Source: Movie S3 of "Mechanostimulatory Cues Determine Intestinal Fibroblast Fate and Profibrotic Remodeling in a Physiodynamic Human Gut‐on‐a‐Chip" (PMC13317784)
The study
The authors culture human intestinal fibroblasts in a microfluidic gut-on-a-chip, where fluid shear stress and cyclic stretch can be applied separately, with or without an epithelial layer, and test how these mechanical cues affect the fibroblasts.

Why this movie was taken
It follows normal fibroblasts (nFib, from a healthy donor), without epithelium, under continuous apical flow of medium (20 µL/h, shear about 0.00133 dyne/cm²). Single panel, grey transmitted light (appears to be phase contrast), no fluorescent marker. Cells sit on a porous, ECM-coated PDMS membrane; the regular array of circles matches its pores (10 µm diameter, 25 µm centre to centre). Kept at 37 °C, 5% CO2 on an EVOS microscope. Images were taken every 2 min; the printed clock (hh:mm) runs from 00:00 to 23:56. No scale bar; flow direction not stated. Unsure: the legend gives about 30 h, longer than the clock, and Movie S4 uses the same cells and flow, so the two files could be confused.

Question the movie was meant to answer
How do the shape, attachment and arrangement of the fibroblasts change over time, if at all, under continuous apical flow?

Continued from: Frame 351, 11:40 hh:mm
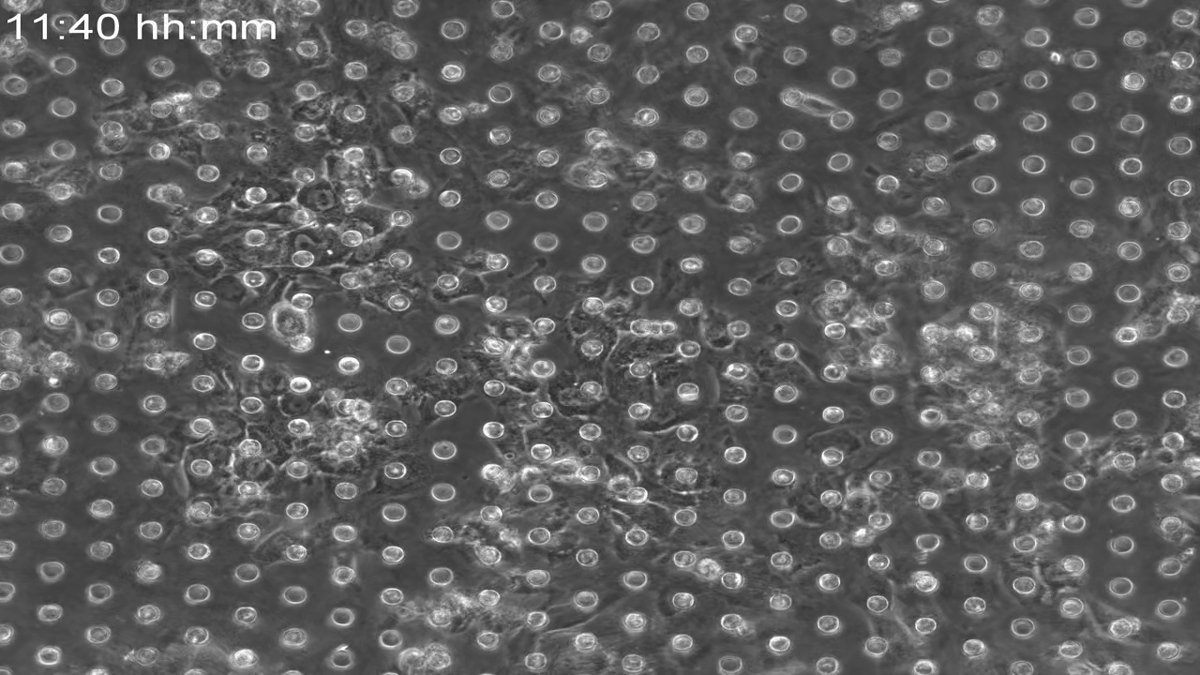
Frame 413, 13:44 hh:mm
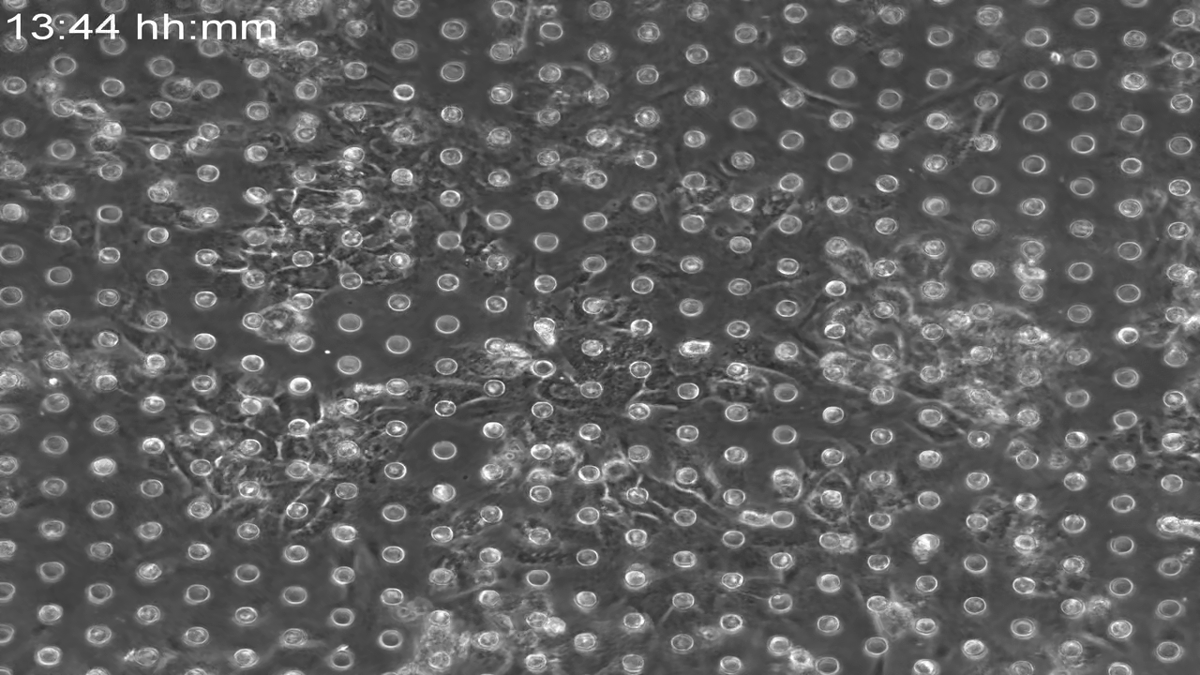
The fibroblasts are rebuilding long links between groups while several individual cells respread. From about 12:24, slender processes extend from the central network to the right-hand patch. On the opposite flank, a thin cellular strand joins the network to the cluster below the bare strip, clearest from 13:04. Smooth, curved edges border open membrane beneath these links, suggesting cables under tension, with traction from each anchored group holding the cells out straight. Their shared run probably follows the positions of the groups: processes elsewhere remain diagonal or branching, so this is not flow alignment.

The large bright cell at the end of the bare strip becomes flatter and granular without resolving into daughters, while the upper-right rod lengthens into a thin, curved cell between 12:24 and 13:04. Both support reversible rounding. Conversely, the bright clump at the network's upper edge spreads by 12:40, then thins and leaves separate compact bodies by 13:44, probably as contacts yield. Another cell nearby stays compact from about 12:40.

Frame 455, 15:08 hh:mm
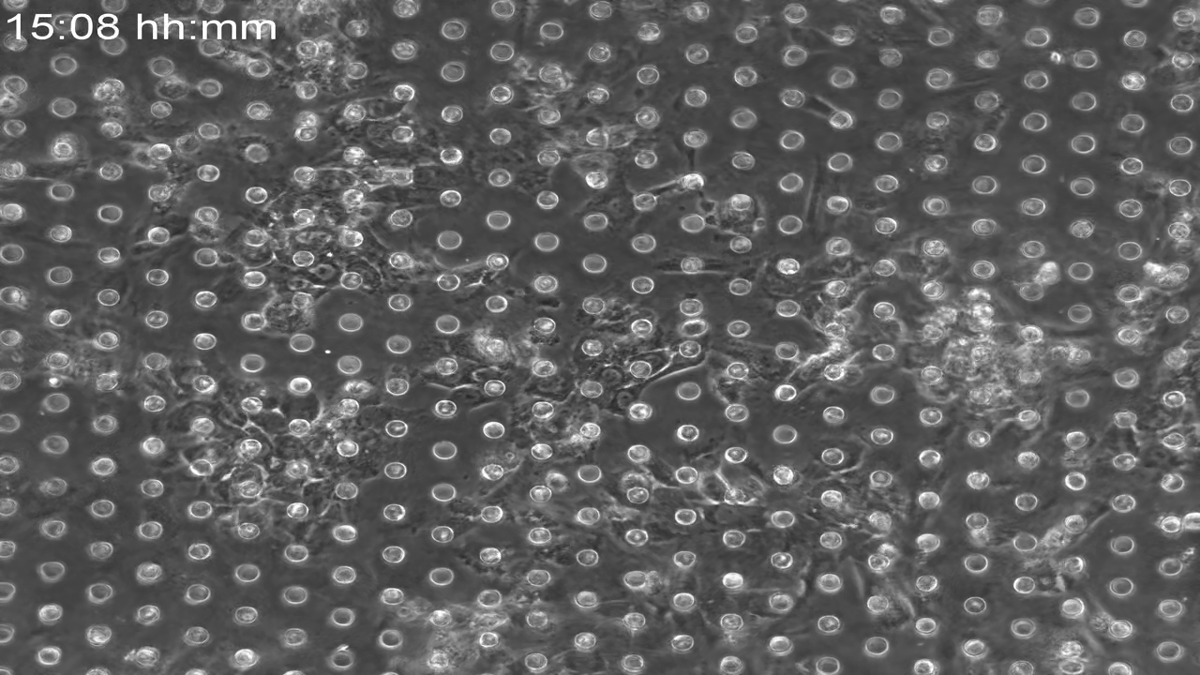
The fibroblasts are dropping the long links they had just built and drawing back into separate groups, so the taut links lasted only one to two hours. The right-hand patch compacts from about 14:12 and holds a straight lower edge through 14:40, as expected of a margin under tension. By 15:08 it is a rounded, dense body, with a branched group left on the side toward the central network and cleared membrane between. Contraction probably outlasted the cell-cell or matrix contacts there; drag is less likely to leave branched, anchored cells behind. The strand to the cluster below the bare strip is also lost.

Single cells remain mobile. The cell at the end of the bare strip, flattened earlier, rounds up brightly again at 14:40 and is flat by 14:52, so the same position contracts and relaxes more than once. The thin, curved upper-right cell shortens again into a rod by 14:40, while below the right-hand patch cells stretch into a diagonal strand from 14:24. The bright, elongated cell below the network gives way to a smooth loop-shaped outline by 14:40, which then fades. New spindles point differently, so alignment remains unsupported.

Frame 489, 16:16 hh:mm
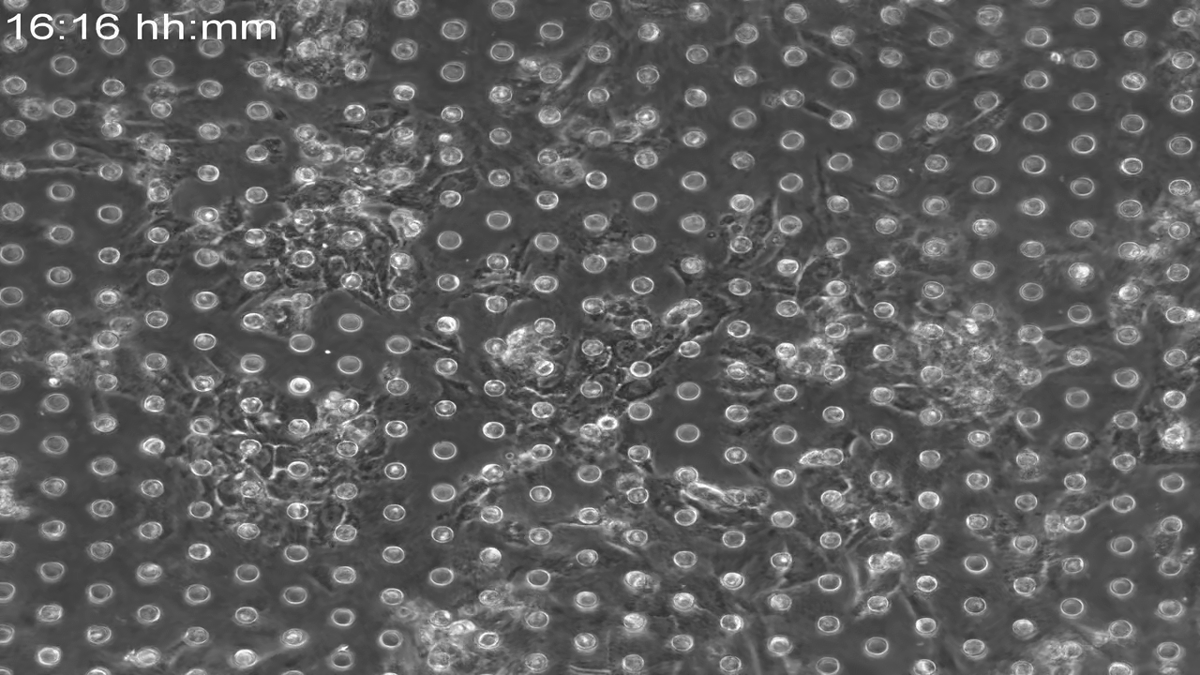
The fibroblasts are relaxing the right-hand patch while tightening other groups, so compaction there was again temporary. Bright, piled-up cells along the patch's upper side remain until about 15:28. Then the mass dulls and loosens, and straight processes reach from its flank across bare membrane, clearest from 15:44. The cells probably lower their contractile tension and rebuild adhesions at the margin; a drop in cell height would look similar. The processes fan out in several directions, which fits cell-generated protrusion better than drag.

By contrast, the branched group left beside the central network draws into a compact clump by 16:16, and a clump within the network becomes brighter and denser from about 15:44. Below the patch, the diagonal strand shortens into a small knot trailing one thin process, as a retracting but still anchored cell would. Beneath the network, a cell becomes a bright, elongated body around 15:52 to 16:04. Upper-right spindles gain a local diagonal trend, but neighbouring groups do not share it.

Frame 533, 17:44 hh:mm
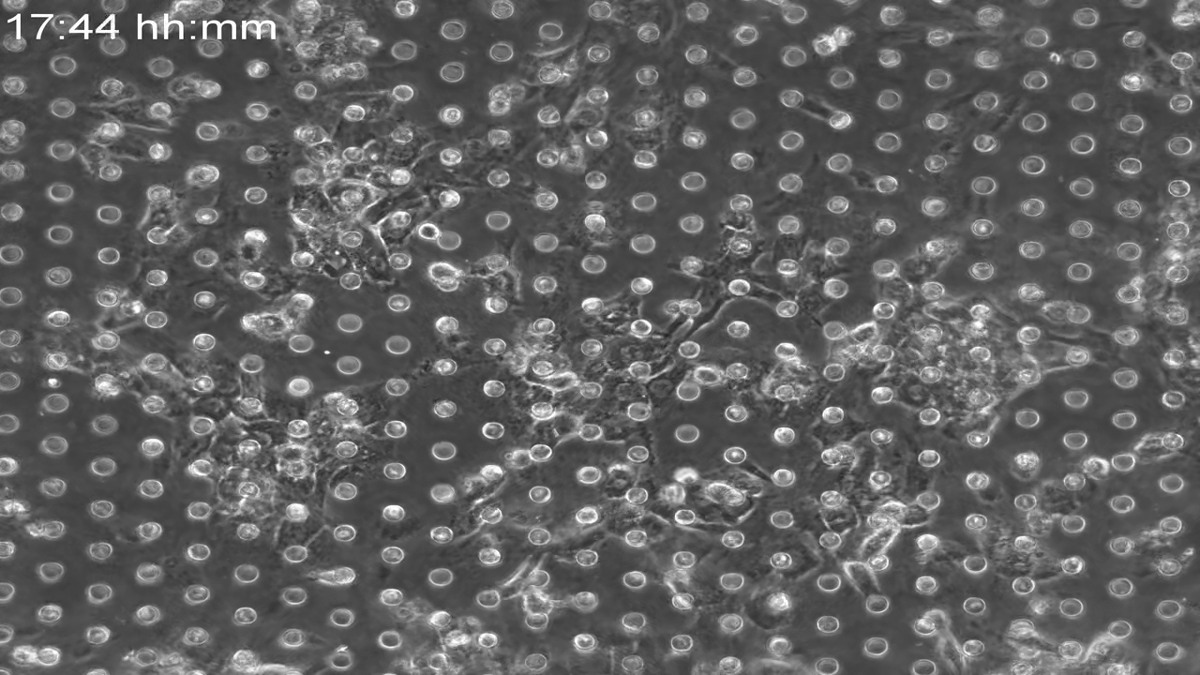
The fibroblasts pull and respread gradually until 17:40, then appear tightened in most groups one frame later, so this last change probably spans missing time, a disturbance or both. Cells differ across the four minutes to 17:44 about as much as they normally do in a quarter of an hour, while the pores stay in place. Compact material also jumps from about 6% to 8% of the membrane between pores. Contraction after a brief interruption, such as cooling or a flow change, would explain so general a response; a spontaneous signal shared by every group is less likely.

Across that step, the upper-left cluster compacts into a bright mesh and loses its long diagonal processes toward the upper centre, which were clear from about 16:48 to 17:40. Below the right-hand patch, cells become a bright branched strand, and beneath the network the elongated cell, stable for over an hour, shortens beside compact bodies. The patch had already begun to tighten by 17:40. Earlier, from about 17:00, cells at the left edge link to the cluster below the strip, and this bridge persists. Adhesion clearly survives: the network still sends a branched process toward the upper right. Orientation remains mixed.

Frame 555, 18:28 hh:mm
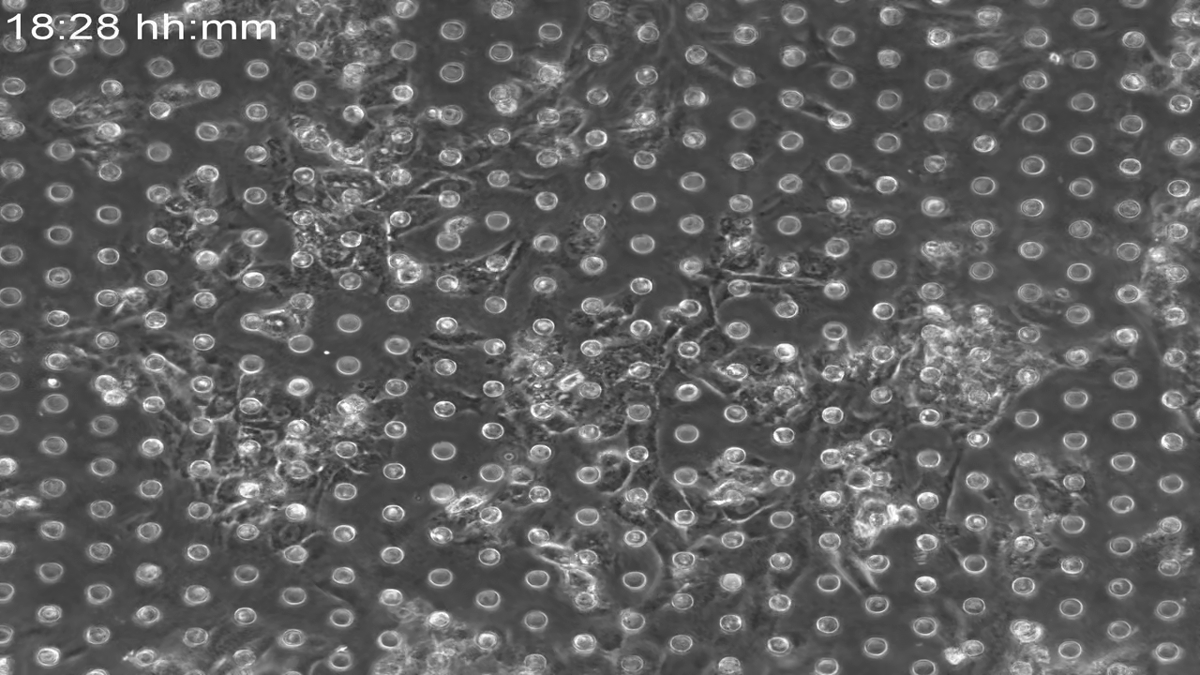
The fibroblasts only partly recover from the tightening at 17:44: compact material falls from about 8% to 7% of the membrane between pores by 18:00, then holds above its earlier 6%. No general detachment follows. The upper-left cluster loosens most and again extends diagonal processes toward the upper centre, clear by 18:16. At the central network's upper-right branch, a bright compact cell appears by 17:52, then gives way by 18:08 to a straight, thin process that persists. Beneath the network, bright bodies dull and flatten over the first half hour, and thin, curved edges emerge beside open membrane, probably margins of spread cells under tension. Eased contractility and renewed adhesion would explain this, as would recovery from a disturbance.

By contrast, cells in the right-hand patch pile into a denser mass by 18:20 but keep a straight lower edge and a slender anchor, the strand below gathers into a bright knot, and the cluster below the bare strip stays compact. A small rod-like cell stays bright within the network from 18:08. Processes run horizontally, diagonally and vertically, so alignment remains unsupported.

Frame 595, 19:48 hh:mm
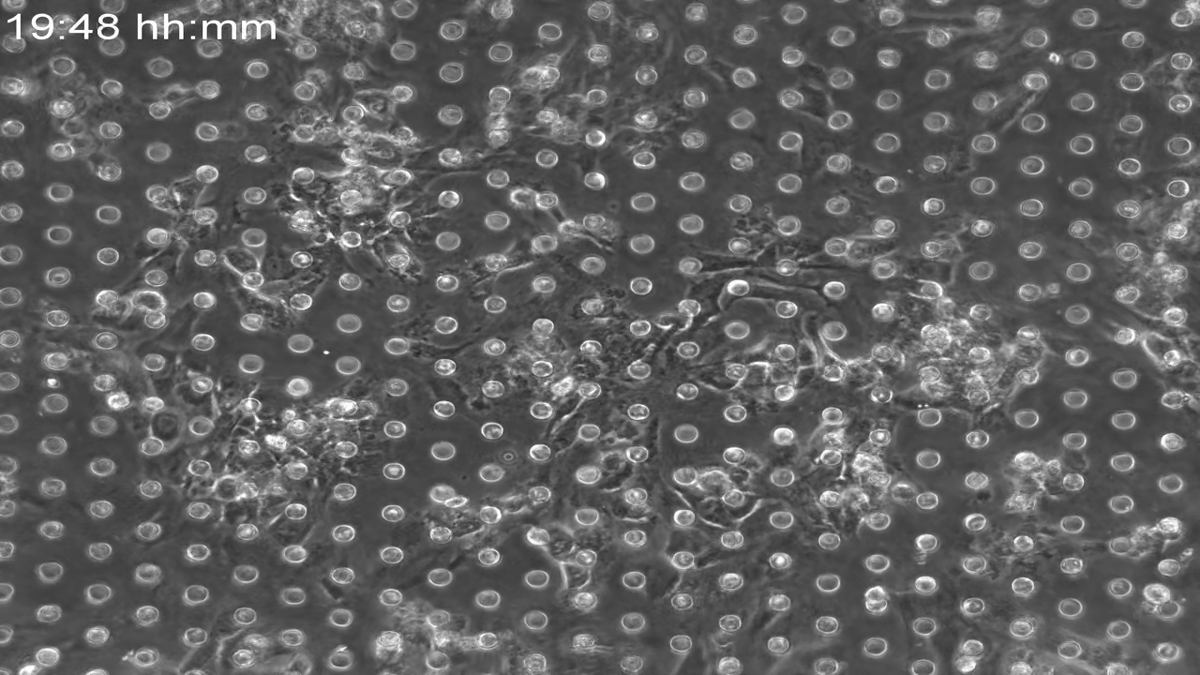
The fibroblasts are shifting which groups they hold on to. The right-hand patch gives up anchors below and rebuilds contact with the central network. Its slender lower process persists at 18:40 and is gone by 18:56, while its outer tapered corner blunts. The straight lower edge survives until about 19:36, then by 19:48 the patch is smaller and less regular. Adhesions at the anchor probably yielded to contraction. Meanwhile, the network's single straight process becomes several thick, curved ones arching toward the patch, clearest from 19:36, suggesting cells reinforcing a shared, tension-bearing path.

Below the patch, the bright knot opens into a looser group and loses its trailing process, whereas the diffuse cells beside it gather into a compact clump by 19:48. A few rounded bodies also appear toward the lower right; division, weakened adhesion or arrival from elsewhere are all possible. The upper-left cluster again withdraws its processes toward the upper centre. New spindles on the right slope in opposing directions, so flow alignment stays unsupported.

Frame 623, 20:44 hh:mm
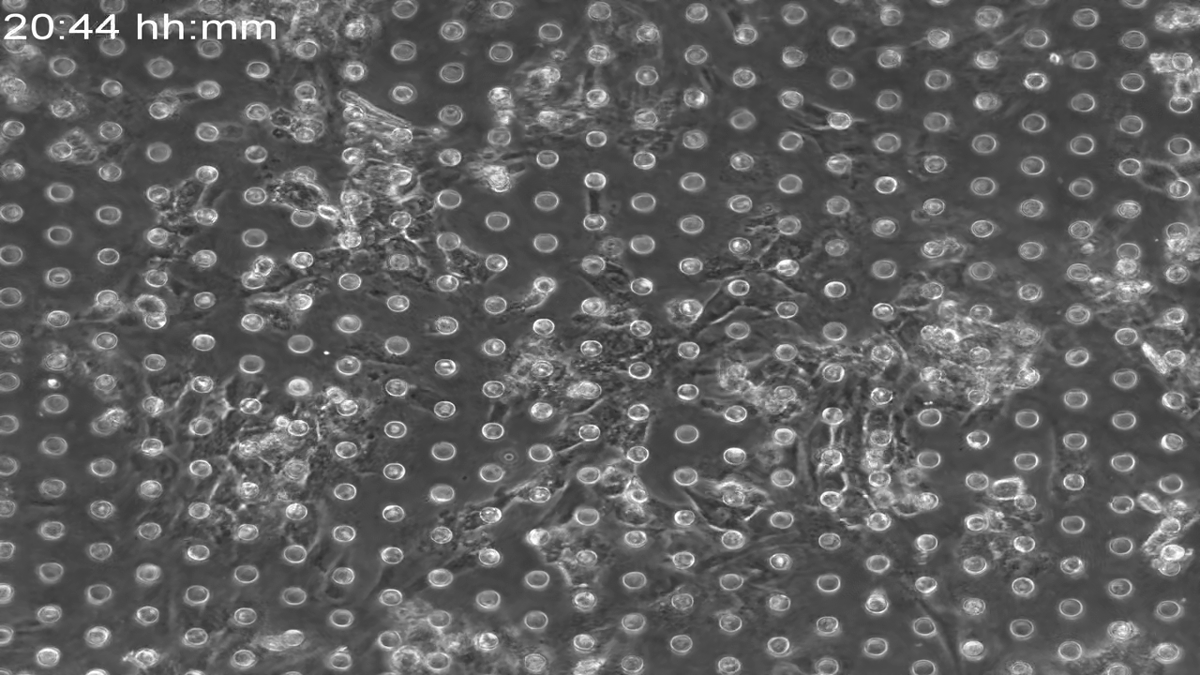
The fibroblasts are redirecting their connections around the right-hand patch and beginning to cross the bare strip. The thick, arching processes from the central network are mostly lost by 20:24, and a remaining bright link to the patch is no longer distinct by 20:44, so the reinforcement I proposed earlier was short-lived at best. Meanwhile, the compact group below the link draws out from about 20:16 into several parallel strands running up toward the patch. Their straightness suggests cells stretched between two anchored groups. Because this run is roughly perpendicular to the former bridge, local traction explains it better than a field-wide flow cue.

The patch itself holds a taut, straight outer edge from 20:00 to about 20:16, then rounds and loosens, as if tension eased. The clump below it spreads by 20:00, and a bright, loop-shaped outline stands there by 20:44; beyond the patch, a cell narrows into a bright rod from 20:08. The upper-left cluster tightens after 20:24 into a bright, streaked mass. From about 20:16 to 20:28, flat, slender cells lie across the strip from the network side, so its membrane can be colonised.

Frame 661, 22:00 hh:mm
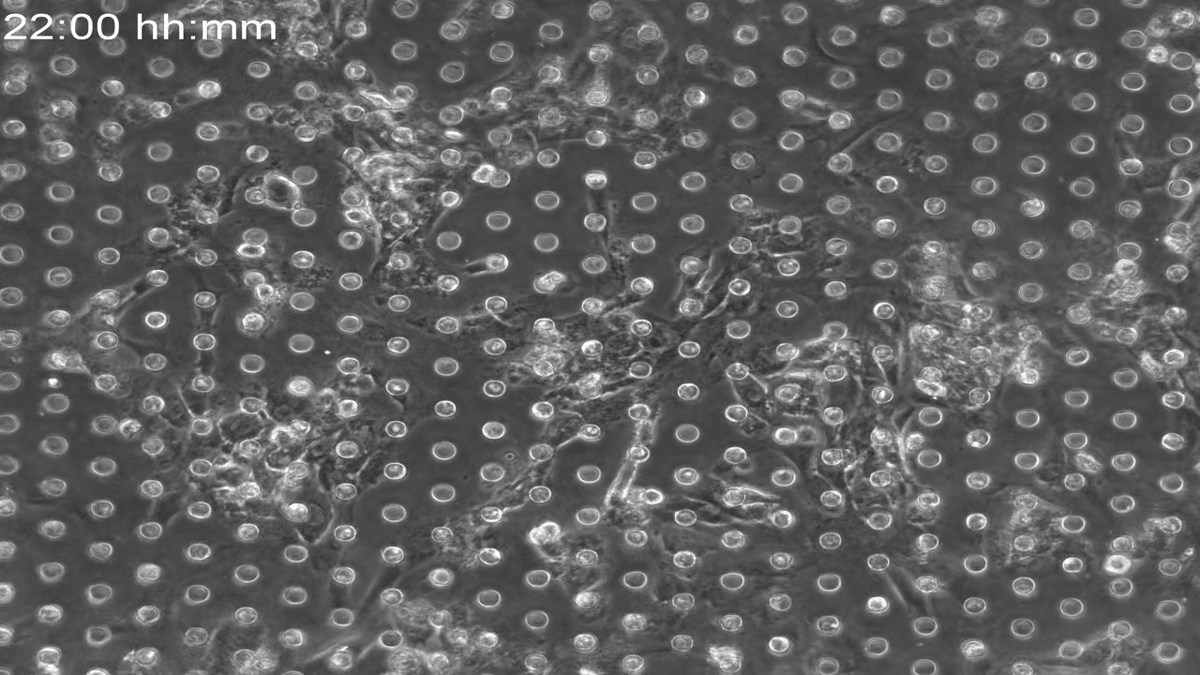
The fibroblasts are trading straight tension lines for curved ones, while a single cell creeps slowly across open membrane. The parallel strands running up toward the right-hand patch persist beyond 21:20, then give way by 22:00 to a looser mesh with a smooth, bowed edge, as expected when cells on one side let go and the margin is pulled inward. The patch stays dense but extends granular cells upward from about 21:20. The loop-shaped outline below it merges into a flatter clump by 20:56.

Between the patch and the right edge, a compact cell stretches sideways at 21:12, then creeps inward and is duller by 22:00. It covers less than 10 µm in about 50 minutes, slow for a crawling fibroblast and as expected of a cell still held by its adhesions. A rounded neighbour stays bright from 21:12 without visibly dividing, perhaps weakly adherent.

Elsewhere, the upper-left cluster rebuilds its link to the upper centre from about 21:36, bordered by a curved edge. Beneath the network, a long, straight cell stands out by 22:00. Its near-vertical run differs from the diagonal spindles above it, so alignment remains local.

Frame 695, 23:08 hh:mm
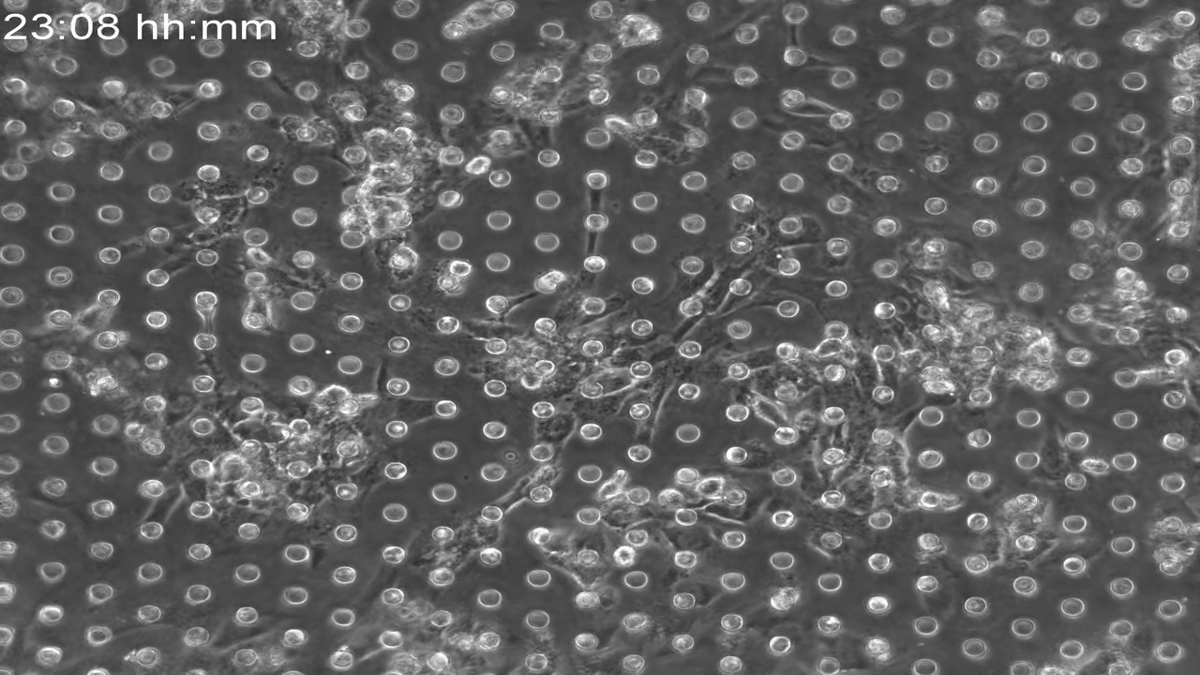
The fibroblasts are contracting into compact groups in several places, while a few anchored processes stay stretched. The upper-left cluster loses its streaked, spread texture and by 22:48 has drawn into a bright mass; by 23:08 smooth, rounded bodies stand out within it and its recent link to the upper centre has thinned. Just below it, a slender cell is replaced by a bright compact body by 22:24, which stays through 23:08. Actomyosin tension probably exceeds matrix adhesion there, though piling up would look similar and nothing is seen to detach.

Beneath the network, the long straight cell persists to about 22:48, then is lost as bright, compact cells gather alongside. In the upper centre, diffuse cells likewise gather into clumps. By contrast, a broad granular process above the network narrows into a straight, thin one by 22:48 and holds, as a cell pulled taut between anchors would. Its vertical run crosses the network's persistent diagonal spindles, so alignment remains local.

